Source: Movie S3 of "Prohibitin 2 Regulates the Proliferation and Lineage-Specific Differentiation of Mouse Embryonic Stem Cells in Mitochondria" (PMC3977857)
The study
The authors lower or raise the level of prohibitin 2 (PHB2), a protein found mainly in mitochondria, in cultured mouse embryonic stem (ES) cells, and test what this does to the cells and their mitochondria.

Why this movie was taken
It is one of four live confocal movies of mitochondria. The cells are EBRTcH3 mouse ES cells carrying a PHB2-specific microRNA construct (miR) under a tetracycline-regulated promoter. Here they were cultured without tetracycline for 4 days, so the miR is expressed to knock down PHB2. The companion Movie S4 shows the same line with tetracycline (miR off). Single panel; the red signal is mitochondria. The dye is not named for this movie; the paper uses MitoTracker elsewhere, so that is likely but unconfirmed. Sixty frames; the printed clock runs from 0 to about 3 min 14 s, so about 3.3 s per frame if evenly spaced. Scale bar 5 µm.

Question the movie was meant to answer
What are the size, shape and movement of mitochondria in ES cells when PHB2 is knocked down?

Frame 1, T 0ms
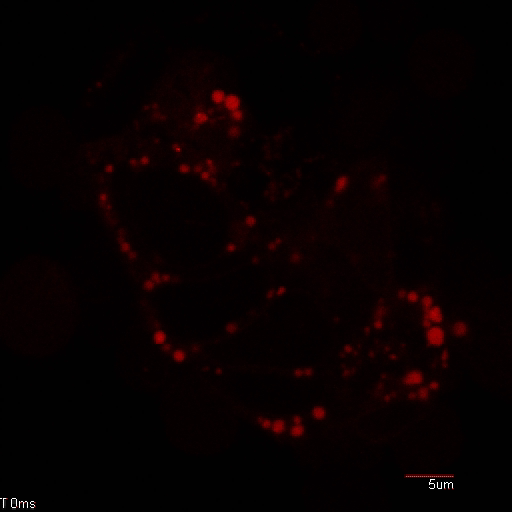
This is a tight colony of mouse ES cells. Each has a large nucleus and only a thin rim of cytoplasm, so the mitochondria line dark ovals that are probably nuclei and gather where cytoplasm is thicker, as in the cell at the colony's lower right edge. Smooth, dim, round lobes up to about 8-10 µm across surround the colony. They are probably membrane blebs, a sign of stress or weak adhesion that could itself affect mitochondria. PHB2 assembles with PHB1 into inner-membrane rings; in mouse fibroblasts and neurons, losing it destabilises long OPA1, which impairs fusion and fragments mitochondria (PMC3493444).

After four days of miR expression, most mitochondria are separate, rounded bodies about 0.5 to nearly 2 µm across. One cell, between the upper and right-hand cells, differs: it keeps dim, fine, bent threads. In the miR-off companion movie mitochondria are also mostly short and round, so roundness alone does not report PHB2 loss; but isolated round bodies there have a median of 0.65 µm and reach only about 1 µm. The larger spheres are what stands out here. They are probably swollen, though unresolved clusters or stained non-mitochondrial vesicles could look similar. Movement cannot be judged yet.

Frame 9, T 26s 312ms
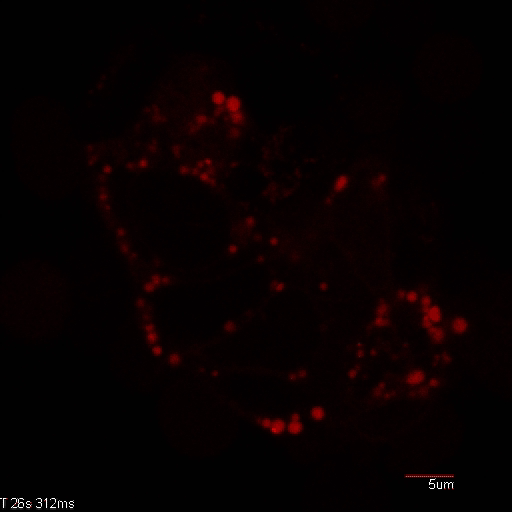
The colony's surface is already changing: a dim bleb beside its left edge, steady for about 20 s, begins to shrink, probably by retracting or leaving the section. Inside the cells most of the larger mitochondria hold their places. The bright pair in the upper cell and the three large bodies on the lower edge shift by less than 0.5 µm, with no directed run. Motor-driven mitochondria in other cells can cover that in a second or less, so these are probably tethered or crowded into the thin cytoplasmic rim, jostling rather than travelling.

Small bodies rearrange more, especially in the lower right cell. Along the left edge, a large body gradually dims and seems to shrink as a string of smaller ones appears beside it. That could be taken for fission, but no constriction is visible, and elsewhere one large body fades while its neighbour brightens, so movement through the thin optical section is likelier. A close pair near the centre now appears as one spot, which may be overlap rather than fusion. The rounded, separate shapes persist, so they are not momentary.

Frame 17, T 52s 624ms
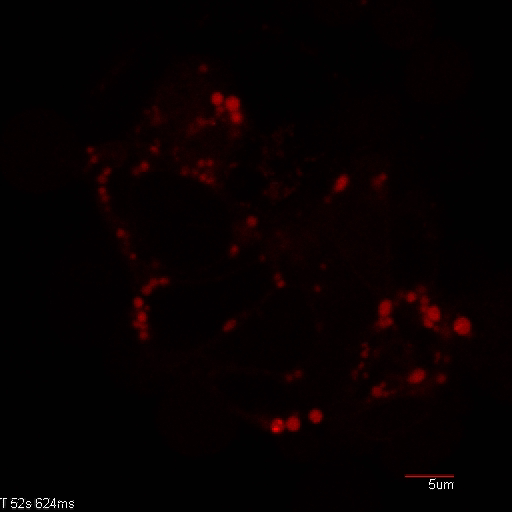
The mitochondria still show no clear long-distance transport, but the cells that hold them are changing shape. The shrinking bleb outside the left edge vanishes by about 39 s, a collapse of roughly 20 s; in human ES cells dynamic blebs retract in about 22 s on average (PMC6414319). At the colony's left rim the lower two mitochondria fade step by step over about 15 s as those above them brighten, and the row ends up slightly farther out. Such coordinated change suggests that the cell rim is moving or tilting through the optical section, more than each organelle being carried by its own motor. On the lower edge small bodies fade while two of the three large ones creep about 0.4 µm, drawing slightly closer together.

Between the central nuclei, one body changes from a broad, dim round to a sharper oval about 1.4 µm long, in line with the narrow strip of cytoplasm. It probably turned or came into focus, though real elongation is possible; either way, some apparent spheres may be short rods seen end-on or blurred. A nearby touching pair turns but remains two bodies, so contact here did not lead to visible fusion. Most mitochondria remain separate and round.

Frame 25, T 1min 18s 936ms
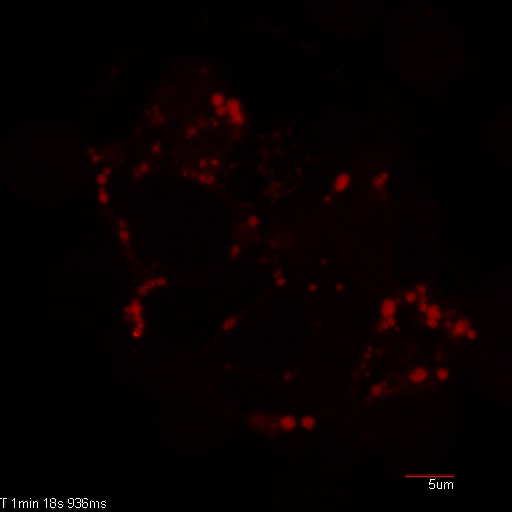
The cells are turning over the lower-edge mitochondria, with some leaving the section as others enter. Two large bodies creep along the rim by about 0.5 and 1 µm in 26 s, and their spacing closes from about 2.5 to 2.1 µm as the line between them turns, so they share a flow without moving as a rigid unit. The third fades to a small blur, while a separate, broader haze appears beyond it at the end of the row, probably another body approaching focus. A dim bleb also moves into view below the colony within one frame at about 56 s. Shifting cortex and cytoplasm explain this better than independent motors.

At the colony's right edge, one of the largest bodies, nearly 2 µm across, comes to look like an irregular clump as a smaller body appears at its side. The local signal does not fall and no constriction is visible, so a neighbour entering the section is likelier than break-up.

The beads on the left edge pack into a nearly continuous chain, but crowding explains this without fusion. A small body newly appears between the central and lower right cells, then shifts about 1 µm in 7 s, so small ones are freer.

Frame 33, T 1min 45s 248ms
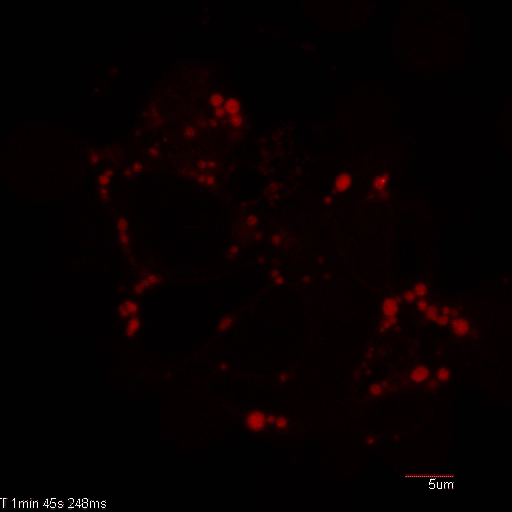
The cells keep carrying mitochondria through the optical section. At the end of the lower-edge row, the broad haze sharpens over about 15-20 s into a smooth sphere nearly 2 µm wide. It is not the third body that faded earlier but a different one, arriving beyond it. Meanwhile the body nearest the lower right cell fades and the middle one shrinks and drifts about 0.7 µm. Opposite ends of the row entering and leaving suggest that the rim is tilting or rolling.

At the right edge, the small body beside the large one fades and a single rounded body remains. This supports overlap with a neighbour rather than break-up, and swelling stays plausible. The left-edge chain separates into distinct beads and a short oval, so crowding, not fusion, probably made it look continuous.

Two small bodies between the central and lower right cells approach from 2.8 to about 1.5 µm apart, mainly because the one that had just moved outward travels about 1.5 µm back in 10 s. It disappears without visible contact or brightening of its partner, and a similar spot is there again by 1 min 45 s, so it probably dipped out of the section. This back-and-forth shows that small mitochondria can move, but it is not a directed run.

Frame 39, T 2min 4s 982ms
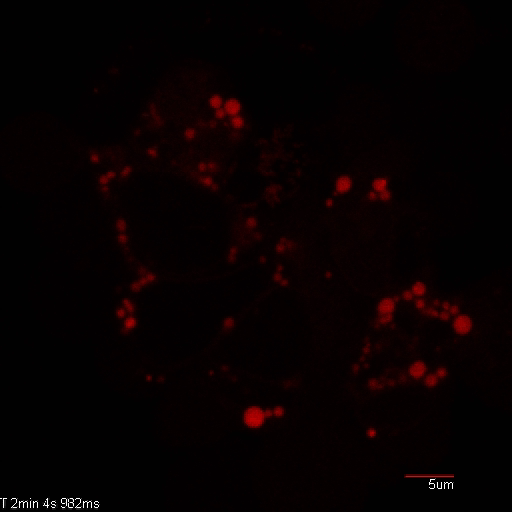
The colony pushes out a new, large bleb, and the neighbouring mitochondria swing as it grows. A smooth lobe emerges below the colony at about 1 min 55 s and reaches over 10 µm across by 2 min 5 s. During just those 10 s the lower-edge row turns by nearly 20°, after holding steady before. The large body stays about 2.6 µm from its neighbour, so they are probably held in shared cytoplasm or tethered together. The timing suggests that the pressure or cytoplasmic flow behind the bleb moved them, though one coincidence does not prove it. The large body brightens and broadens to about 2.0 µm, most simply because its midplane is entering focus. It is smooth and filled throughout, which favours a swollen body over a cluster, though not its identity as a mitochondrion.

The body between the central nuclei and the short oval on the left edge both look round again, so some apparent shape changes probably reflect orientation or focus. A body in the lower right cell sharpens beside its large, persistent neighbour, without evidence of budding.

Small bodies between this cell and the central ones appear, shift and vanish between frames until one remains. They cannot be tracked well enough to identify motor-driven runs.

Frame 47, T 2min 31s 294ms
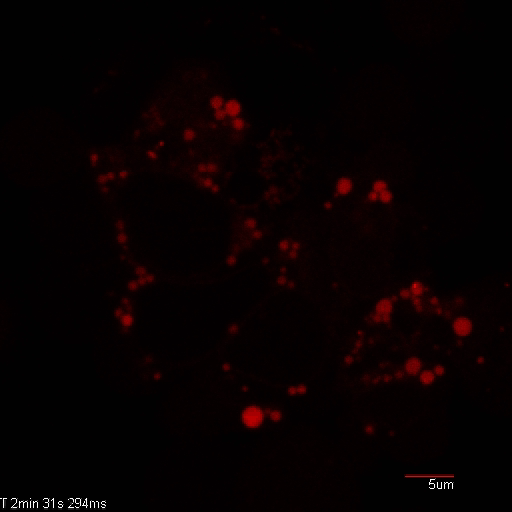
The lower right cell is now shifting its cytoplasm unevenly, taking groups of mitochondria with it. Its lower trio moves about 0.4-0.7 µm toward the colony interior, and the string of small bodies on its inner side shifts roughly 1 µm in the same general direction, while the large body at its outer edge moves only about 0.2 µm. Local cytoplasmic flow or a change in cell shape is therefore likelier than drift of the whole dish, or motors pulling each organelle alone.

The large bleb below the colony stops growing at about 12 µm and stays out. A tiny bright body appears inside it for two frames near 2 min 25 s, and several more wander in the broad lobe beyond the lower right cell, so stained organelles can evidently enter these protrusions.

Near the lower edge, a dim smear sharpens within about 10 s into two separate round bodies, and haze beside the central nuclei resolves into three. These are most simply bodies entering the section, not fission.

The lower-edge row swings partly back, by about 10°, once the bleb has stopped growing, while its largest body stays near 2.1 µm and smooth. The tilt is thus not one-way and a swollen body remains plausible. No clear fusion, division or directed run is seen.

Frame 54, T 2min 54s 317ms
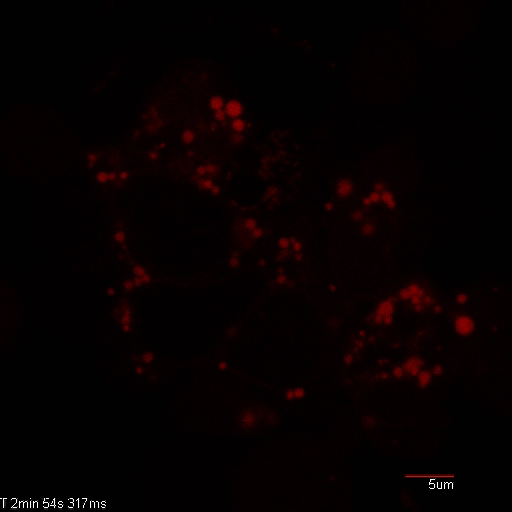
The cells are still carrying mitochondria in depth, each cell differently. At the lower edge, the largest body shrinks and dims from a 2 µm disc to a faint blur over about 20 s as its neighbour fades with it, while the pair just inside stays bright. Loss of membrane potential could dim a potential-sensitive dye, but the paired fading and steady shrinkage better fit a sphere leaving the section. It never resolves into pieces, which again favours one swollen body over a cluster.

In the cell at the colony's right, a compact trio gives way to a chain of smaller bodies, its large neighbour blurs, and two dim bodies emerge nearby. In the lower right cell, two smooth large bodies turn lumpy during the last 10 s. Fragmentation is possible, but the group's total signal falls by about 15% at the same time, so part of it is probably leaving the section as bodies at other depths show through. The upper cell's mitochondria stay sharp and nearly still, arguing against simple focus drift or bleaching. There is still no clear directed run.

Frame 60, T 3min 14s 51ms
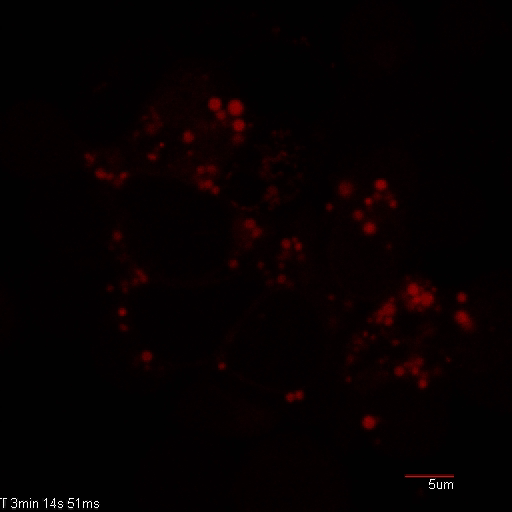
The cells keep tilting their contents through the section, and the clearest evidence is opposite changes in nearby regions. At the lower edge the fading large body disappears, while a dim patch below the lower right cell sharpens over about 10 s into a sphere near 1.5 µm. Two dim bodies in the right-hand cell also come into focus. Whole-field focus drift would not readily do this, and the upper cell's group barely moves.

The nearly 2 µm sphere outside the lower right cell becomes an oblique oval of about 1.9 by 1.2 µm near 3 min and stays so. Its local signal falls by over a third, so it is more likely leaving the section, perhaps deforming, than overlapping a second body; no neck or separation shows division. The two large bodies in that cell's lower group do not become smooth again: small beads take their place to the end as the group's signal keeps falling. That suits departure in depth, but break-up cannot be excluded.

To the end, most mitochondria stay separate and round, some probably swollen, while the cell beside the upper one still holds its dim threads. No clear fusion, fission or directed run is seen. Since miR-off mitochondria are also mostly short and round, the large spheres, more than the lack of a network, are what would support an effect of knockdown.

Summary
Mitochondrial shape reflects a balance of fusion and fission; PHB2, in the inner membrane, supports fusion in other cells by stabilising long OPA1 (PMC3493444). In these ES cells after four days of miR expression, most labelled organelles start and remain separate, round bodies in thin cytoplasm around large nuclei. One cell keeps dim threads instead. The state was already established at 0 s.

The colony is surrounded by probable membrane blebs that change throughout. One beside the left edge shrinks from about 20 s and is gone by 39 s; another emerges below the colony at about 1 min 55 s and reaches about 12 µm within some 15 s. Large mitochondria mostly jostle or creep with their surroundings, and the lower-edge row swings by nearly 20° while that bleb grows, then about 10° back by 2 min 31 s. Its largest body, about 2.1 µm, leaves the section by 3 min 14 s as other spheres enter elsewhere, and the upper cluster hardly moves. Local cell-shape change therefore probably carries the organelles in depth. No clear fusion, fission or directed run is seen.

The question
Partly answered. With the miR on, most bodies are round and about 0.5-2.1 µm across, with short ovals and one cell of fine threads. In the miR-off movie (S4) mitochondria are also mostly short and round, but smaller: isolated round bodies have a median of 0.65 µm against 0.89 µm here, none reached 1.3 µm in the ten frames measured, and here one to five per frame did. Enlarged spheres, not roundness, separate the two movies. Movement is mainly jostling and shared drift of up to about 1 µm over tens of seconds; one small body went about 1.5 µm in 10 s, back along its outward path (1 min 45 s). Single-plane imaging every 3 s could miss fast runs and brief fission or fusion. One field per condition, a blebbing colony here and an unconfirmed dye leave PHB2 loss unproven as the cause; repeats and measured PHB2 levels are needed.

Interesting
1. The cell between the upper and right-hand cells keeps dim, bent mitochondrial threads, some apparently several micrometres long, while its neighbours hold bright spheres (0 s to 3 min 14 s). It could have weaker knockdown, be another cell type, or be less stressed. Moderate confidence in the shape, low in the cause; combine z-stacks with PHB2 staining and a potential-independent mitochondrial marker.

2. Large smooth spheres sit beside much smaller bodies within one cell (lower right, 2 min 31 s). Uneven swelling, local damage or stained non-mitochondrial vesicles could explain this. Moderate confidence in the size difference, low in its cause; test with TOM20, matrix and lysosome markers, and correlative electron microscopy for cristae.

3. The colony blebs, and a row of mitochondria swings as a large bleb grows nearby (1 min 55 s to 2 min 5 s). Pressure-driven cytoplasmic flow could do both, and cell stress could cause blebbing and swelling together. The miR-off field shows no clear outer colony edge, so it cannot say whether blebbing follows PHB2 loss; the colony edges in Movies S1 and S2 look smooth. Moderate confidence in the timing, low in the link; image a membrane marker and caspase reporter in both conditions, then inhibit myosin II.

